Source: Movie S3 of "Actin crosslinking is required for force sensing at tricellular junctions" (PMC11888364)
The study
The authors ask how the actin crosslinker Fimbrin relates to mechanical force, actin organization and cell adhesion at tricellular junctions (where three cells meet) in the living Drosophila embryonic epithelium during axis elongation.

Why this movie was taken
A laser was used to ablate the apical cortex of one cell, a manipulation used to raise tension locally at tricellular junctions, in a Fimbrin null mutant embryo (stage 7-8). The only channel is Canoe-YFP, a protein linking adherens junctions to actin, shown in the mpl-inferno look-up table (dark purple low, yellow-white high). One panel, 20 x 20 µm. The printed clock runs from 0 to 170 s over 18 frames, about 10 s apart; 0 s is the time of maximal area expansion of the ablated cell, so the laser cut itself precedes the movie. The ablated cell is not marked in the frames.

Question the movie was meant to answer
Without Fimbrin, what happens to cell shape and to Canoe level and distribution at junctions around the ablated cell over time, if anything?

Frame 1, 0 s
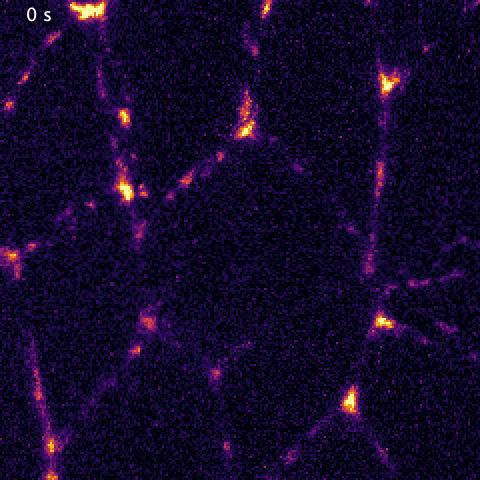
This epithelium is a sheet of cells held together near their apices by cadherin-based adherens junctions, with contractile actomyosin pulling on the contacts. During axis elongation cells exchange neighbours, so junctions must remodel without coming apart. Tricellular vertices are especially demanding because pulls from several edges converge there. Canoe, the Afadin homologue, links junctions to actin, and in other work it accumulates at these vertices when tension rises. Fimbrin bundles actin filaments and is absent here, so the experiment asks whether the vertices can still respond once the network that transmits or bears force lacks this crosslinker.

Even without Fimbrin, Canoe still concentrates where cells meet: several vertices carry compact, strong Canoe-YFP, while two-cell contacts carry thinner, broken signal. Vertices are unequal, and those along the lower side of the large central cell are much weaker than the one at its top.

That cell, about 10 µm across, is probably the ablated one, its apex spread because its cortex no longer resists its neighbours' pull. Its outline is patchy, with little Canoe along its lower and right-hand borders. Stretching or damage could have thinned Canoe there, or it may have been low beforehand; with no pre-cut frame, this is only the baseline for later change.

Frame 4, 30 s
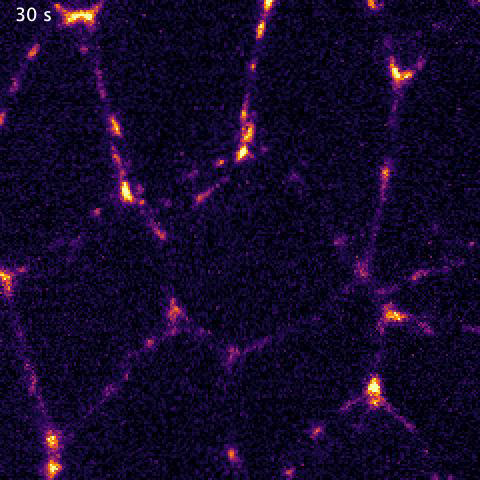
The central cell is now closing from its maximal expansion, which supports its being the ablated one, and its closure is speeding up. Its traced apical area falls from about 60 to 42 µm², and its top and two lower vertices each move about 1 µm inward, roughly half of it in the last 10 s; the right-hand corner shifts only about 0.3 µm. Probably actomyosin is reassembling in its cortex or along its rim, pulling on attached contacts; myosin is not labelled, so passive recoil of the neighbours could also contribute.

As its top vertex is drawn in, Canoe there splits into bright patches strung along the contact leading away from the cell, and that contact carries more continuous signal. This fits an edge under load, though a focal shift could also bring it into view. The lower vertices stay weak despite moving, so displacement alone has not obviously enriched Canoe there.

The left side yields differently. The bright Canoe focus at the left corner stays put, while the short strand running from it into the rim is drawn about 1 µm inward. Along the upper-left border, one track of Canoe becomes two by 20–30 s: an inner strand that moves with the cell and a row of spots left further out. The inner strand is probably the cell's retreating edge, with some Canoe left behind on the neighbour; folding or tilting of the contact is also possible.

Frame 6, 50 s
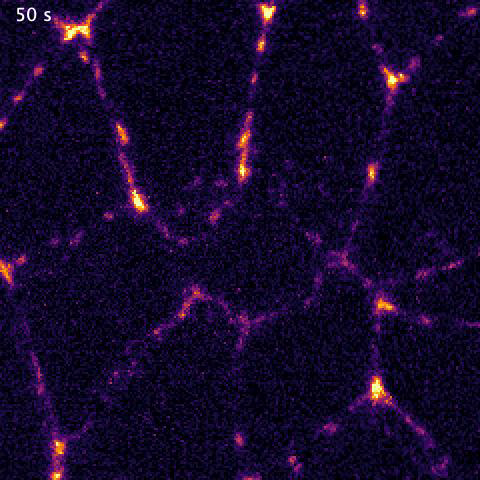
The ablated cell keeps closing fast, its traced apical area falling from about 42 to 23 µm² in 20 s. Its right-hand corner now joins in, moving inward about 0.9 µm after barely shifting before, and the two lower vertices cover roughly 1.1–1.4 µm. More of the rim is therefore being drawn in, probably by recovering actomyosin, although neighbours pushing inward would look similar.

Canoe does not rise at the vertices with this motion. The lower ones stay weak, with the left one dimmer than at 30 s, and Canoe at the right-hand corner remains faint and spread out. The lower border's right-hand part bows outward rather than running straight, so it may be slack.

On the upper-left side, the strand from the bright left corner and the inner strand from the top vertex join by 50 s into one continuous line that bows deep into the cell, leaving fainter spots outside it. This is most simply the cell's own edge, pushed or pulled in with the upper neighbour following. The bright left focus now lies about 2.5 µm outside the cell's left end, so it probably marks a vertex between neighbours rather than the cell's own corner. Near the top vertex, the patches line up into one streak along the contact above.

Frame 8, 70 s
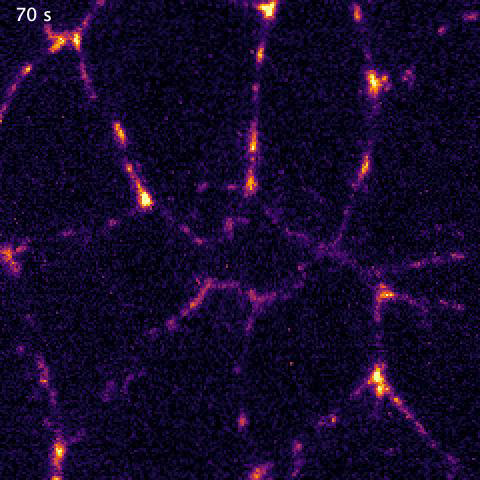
The ablated cell's apex halves again, from about 23 to 12 µm², as both its dimensions shrink. The lower right-hand vertex and the right-hand corner each move roughly 1 µm inward. Some surrounding vertices shift the same way, so the neighbours are being dragged along or are relaxing inward.

The lower border's right-hand part is still bowed between its vertices while it shortens, so it shows no sign of being pulled taut. Along the upper right border, scattered Canoe spots give way to a faint, nearly continuous line reaching the right-hand corner. Junctional Canoe may be gathering as the edge shortens, although the contact could also be returning to focus.

With that line visible, the cell's upper edge can be followed: it lies inside the compact Canoe focus at the top vertex. That focus probably now sits on the contact between the two upper neighbours, trailing the cell's retreating corner, or at a different depth. The vertices still show no clear gain: the top focus is dimmer, and the right-hand corner stays faint and spread out.

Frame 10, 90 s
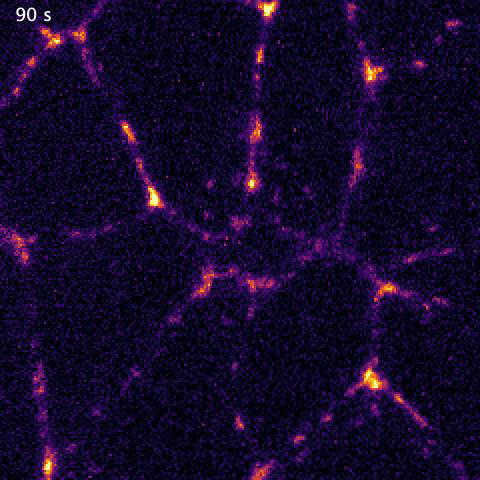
The ablated cell's apex is still contracting, but more slowly, from about 12 to 9 µm²: the bright top focus has stalled, while the lower right-hand vertex advances about 0.5 µm and the left one about 0.3 µm. Inward pull and neighbour resistance may be approaching balance.

Canoe is now shifting modestly toward some vertices. Near the lower left-hand vertex, a streak that ran down the adjoining contact shortens into a compact patch, and the lower right-hand vertex becomes somewhat stronger. The contacts leading away from both turn fainter and more broken, so Canoe may be concentrating at the corners as these edges lengthen, though focal drift could contribute. The top focus also becomes compact and strong again by 90 s, a small gain after its dimming.

The upper right border is again broken spots, which weakens my earlier suggestion that Canoe was gathering there. At the upper left, the strand forming the cell's inner edge is more continuous while the outer spots fade, consistent with that strand being the true border. Its upper end lies more than 1 µm inside the bright top focus, so the focus still trails the edge.

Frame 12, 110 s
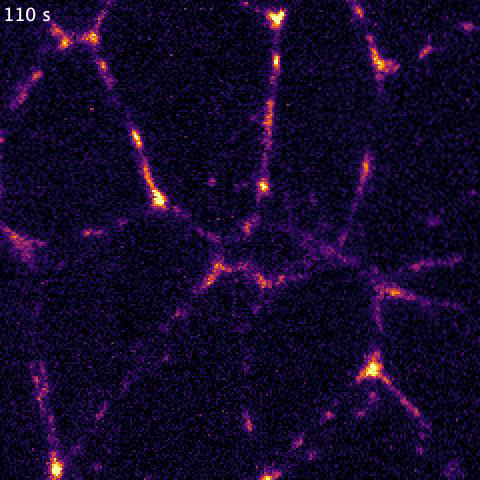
The ablated cell's contraction has nearly stalled, with its apex at about 8 µm². The top focus, right-hand corner and lower right-hand vertex all shift sideways by about 0.2–0.5 µm, largely with the surrounding tissue, and the cell's own height stays close to 3 µm. The exception is the left end, where the lower left-hand vertex rises about 0.4 µm toward the inner Canoe strand, and a faint bridge of signal now spans the narrowed gap.

The inner strand also now extends from its upper end toward the top focus through a tilted patch and faint signal. A nearly closed outline results, which supports the strand being the cell's real upper-left border, pushed in by the bulging neighbour. The bright top focus lies about 1 µm outside this outline.

Canoe at the vertices hardly rises further, but the lower two keep the gain they had by 90 s. Canoe becomes more continuous along the contact above the top focus and the one leading up from the left corner, which fits sustained load there. The contact above the right-hand corner instead has a wider gap further up, so the response is uneven, and focus may contribute.

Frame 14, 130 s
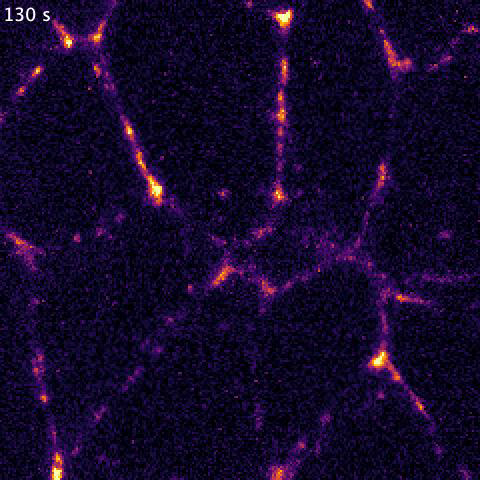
The ablated cell has stopped closing and is now being reshaped together with its neighbours. The top focus and the lower right-hand vertex stay about 4 µm apart because both move sideways and in the same downward direction, so the first moves inward while the second moves outward. The right-hand corner is carried about 0.7 µm outward, with surrounding vertices on that side also moving outward by 0.3–0.6 µm. The apex lengthens slightly at an unchanged area of about 8 µm², so tissue-scale movement probably outweighs any remaining pull from the cell.

The bright left focus separates from the lower left-hand vertex by about 0.8 µm. Between them, the inner Canoe strand fades and gains a gap, perhaps because stretching dilutes Canoe or the contact tilts out of focus.

The lower border's right-hand segment changes the other way: it pulls out into a straight, nearly continuous line, consistent with a loaded contact. Canoe at the top focus dims steadily, undoing its gain at 90 s, and the contact above breaks into beads, which weakens my reading of sustained enrichment there. The lower vertices keep their modest gain and the right-hand corner remains diffuse. At two neighbouring vertices on the right-hand side, Canoe falls by roughly a third, so redistribution is not confined to the ablated cell.

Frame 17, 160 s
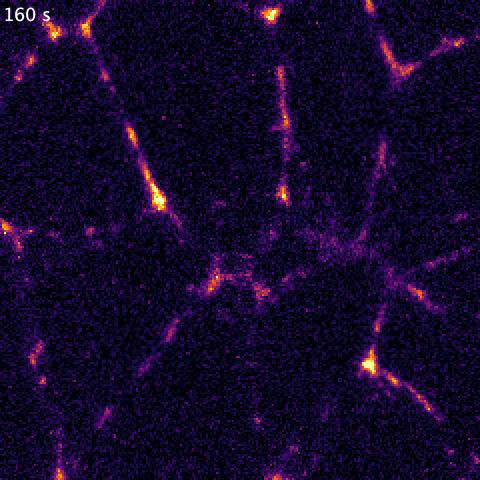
The ablated cell has stopped closing: its apex holds at about 8 µm² and lengthens a little, with the lower left-hand vertex shifting up to 0.5 µm outward, away from the cell. Pull from its cortex is probably now balanced or exceeded by the surrounding tissue.

Canoe along the rim does not consolidate. The patch on the upper-left edge, below the top focus, holds its strength until about 140 s and then loses roughly half of it by 160 s, leaving that border poorly traced. The lower border's right-hand segment stays line-like until 150 s, then becomes fainter and more broken at 160 s as the right-hand corner turns into a diffuse haze. A local focal shift could explain that abrupt loss, so it need not mean that the junction failed or that its load was released.

Along the contact running outward from the lower left-hand vertex, scattered spots gather into short streaks, yet that vertex itself does not brighten further. Strong Canoe persists at the left focus and at a neighbouring vertex below and to the right, so bleaching alone does not explain the weak rim.

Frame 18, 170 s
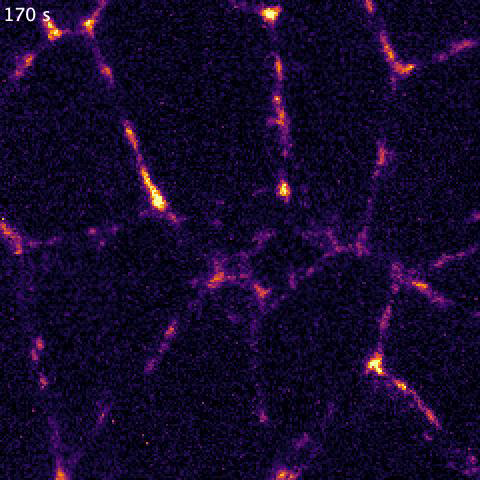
The ablated cell ends the movie strongly constricted and no longer contracting. Its apex stays at about 8 µm², roughly a seventh of its area at 0 s, while a neighbouring vertex below and to the right drifts about 0.3 µm outward with the tissue. Its size before the cut is not shown.

Its junctions are still in place. The haze at the right-hand corner resolves into a small branched focus, and the lower border's right-hand segment returns as a thin, beaded Canoe line. Such quick recovery favours the focal shift I suggested at 160 s over a real loss of the contact. Faint Canoe also reappears on the contact below the lower right-hand vertex and along the upper-left border.

The top focus is compact and strong again, though still below its starting level. The lower vertices keep a modest gain, clearer on the right than on the left. Without Fimbrin, the cell constricts, probably through actomyosin, and its neighbours stay attached, but its vertices show no rise in Canoe shared by all of them. Whether Fimbrin loss causes this requires the wild-type comparison.

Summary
Canoe links cadherin junctions to actin and concentrates where three cells meet, where actomyosin pulls from several edges converge. In this Fimbrin-null epithelium it still does so at 0 s, but unequally: the probable ablated cell has strong top and left corners and weak lower ones. From 0 to 90 s that cell closes, its traced apical area falling from about 60 to 9 µm², fastest from 20 to 60 s, probably as its cortical actomyosin recovers and the released neighbours relax. In the study's separate Fimbrin movie of myosin (Movie S7), myosin does gather across the ablated cell's apex, peaking near 80 s. By 50 s the upper-left edge bows deep into the cell, leaving the bright left focus, and later the top one, outside the retreating rim. By 90 s Canoe is modestly stronger at the two lower vertices. Closure then stalls: from 110 to 170 s the area stays near 8 µm² and tissue movement dominates. The lower border pulls straight near 130 s, while Canoe elsewhere on the rim stays patchy, fading and returning partly with focus.

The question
Partly answered. The cell contracts for about 90 s (0, 50 and 90 s frames) and then holds (130 and 170 s), so Fimbrin loss does not prevent closure or visibly detach its neighbours. Canoe persists at junctions but shows no rise shared by all the cell's vertices. The lower right one gains about a third to a half from 90 s to the end and the lower left only about a tenth; the top falls by about a third before partly recovering, the right-hand corner stays diffuse, and the left is too close to the display ceiling for a rise to show. In the single wild-type movie (Movie S2), the cell closes less, from about 50 to 18 µm², its outline stays continuous, and summed Canoe at its five vertices is about 20% higher by 90 s; the matching sum here is about 6% lower. This is in the direction of a weaker response, but it compares one embryo each, with bleach-corrected brightness, no pre-cut frame or tension measurement, and an inferred ablated cell; quantification across embryos is needed.

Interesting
1. The brightest Canoe foci do not follow the retreating rim: by 90 s the left focus lies nearly 3 µm and the top one more than 1 µm outside it, on contacts between neighbours. In the wild-type movie the bright foci stay at the cell's own corners. Fimbrin may help keep Canoe at a moving vertex, or the left corner may simply have joined more than three cells. Fairly sure of the geometry, unsure of cause; add a membrane marker and z-stacks.

2. Away from the cell, at the upper left, a broad Canoe bar where four contacts converge resolves into two foci joined by a faint contact, about 0.5 µm apart at 60 s, 0.8 at 90 s and 1.4 by 170 s. This may be a new contact growing in a neighbour exchange without Fimbrin. Moderately sure, because the early bar is at the display ceiling; track a membrane marker for longer, in both genotypes.

3. Canoe shifts off some neighbouring vertices. The vertex just beyond the right-hand corner and the one above it lose about half their Canoe by 140 s; near the first, a streak appears on the adjoining contact. Fimbrin might help confine Canoe to vertices, but outlying vertices in the wild-type movie also dim, though less abruptly. Low confidence because of focus; compare z-stacks and Canoe photobleaching recovery with wild type.

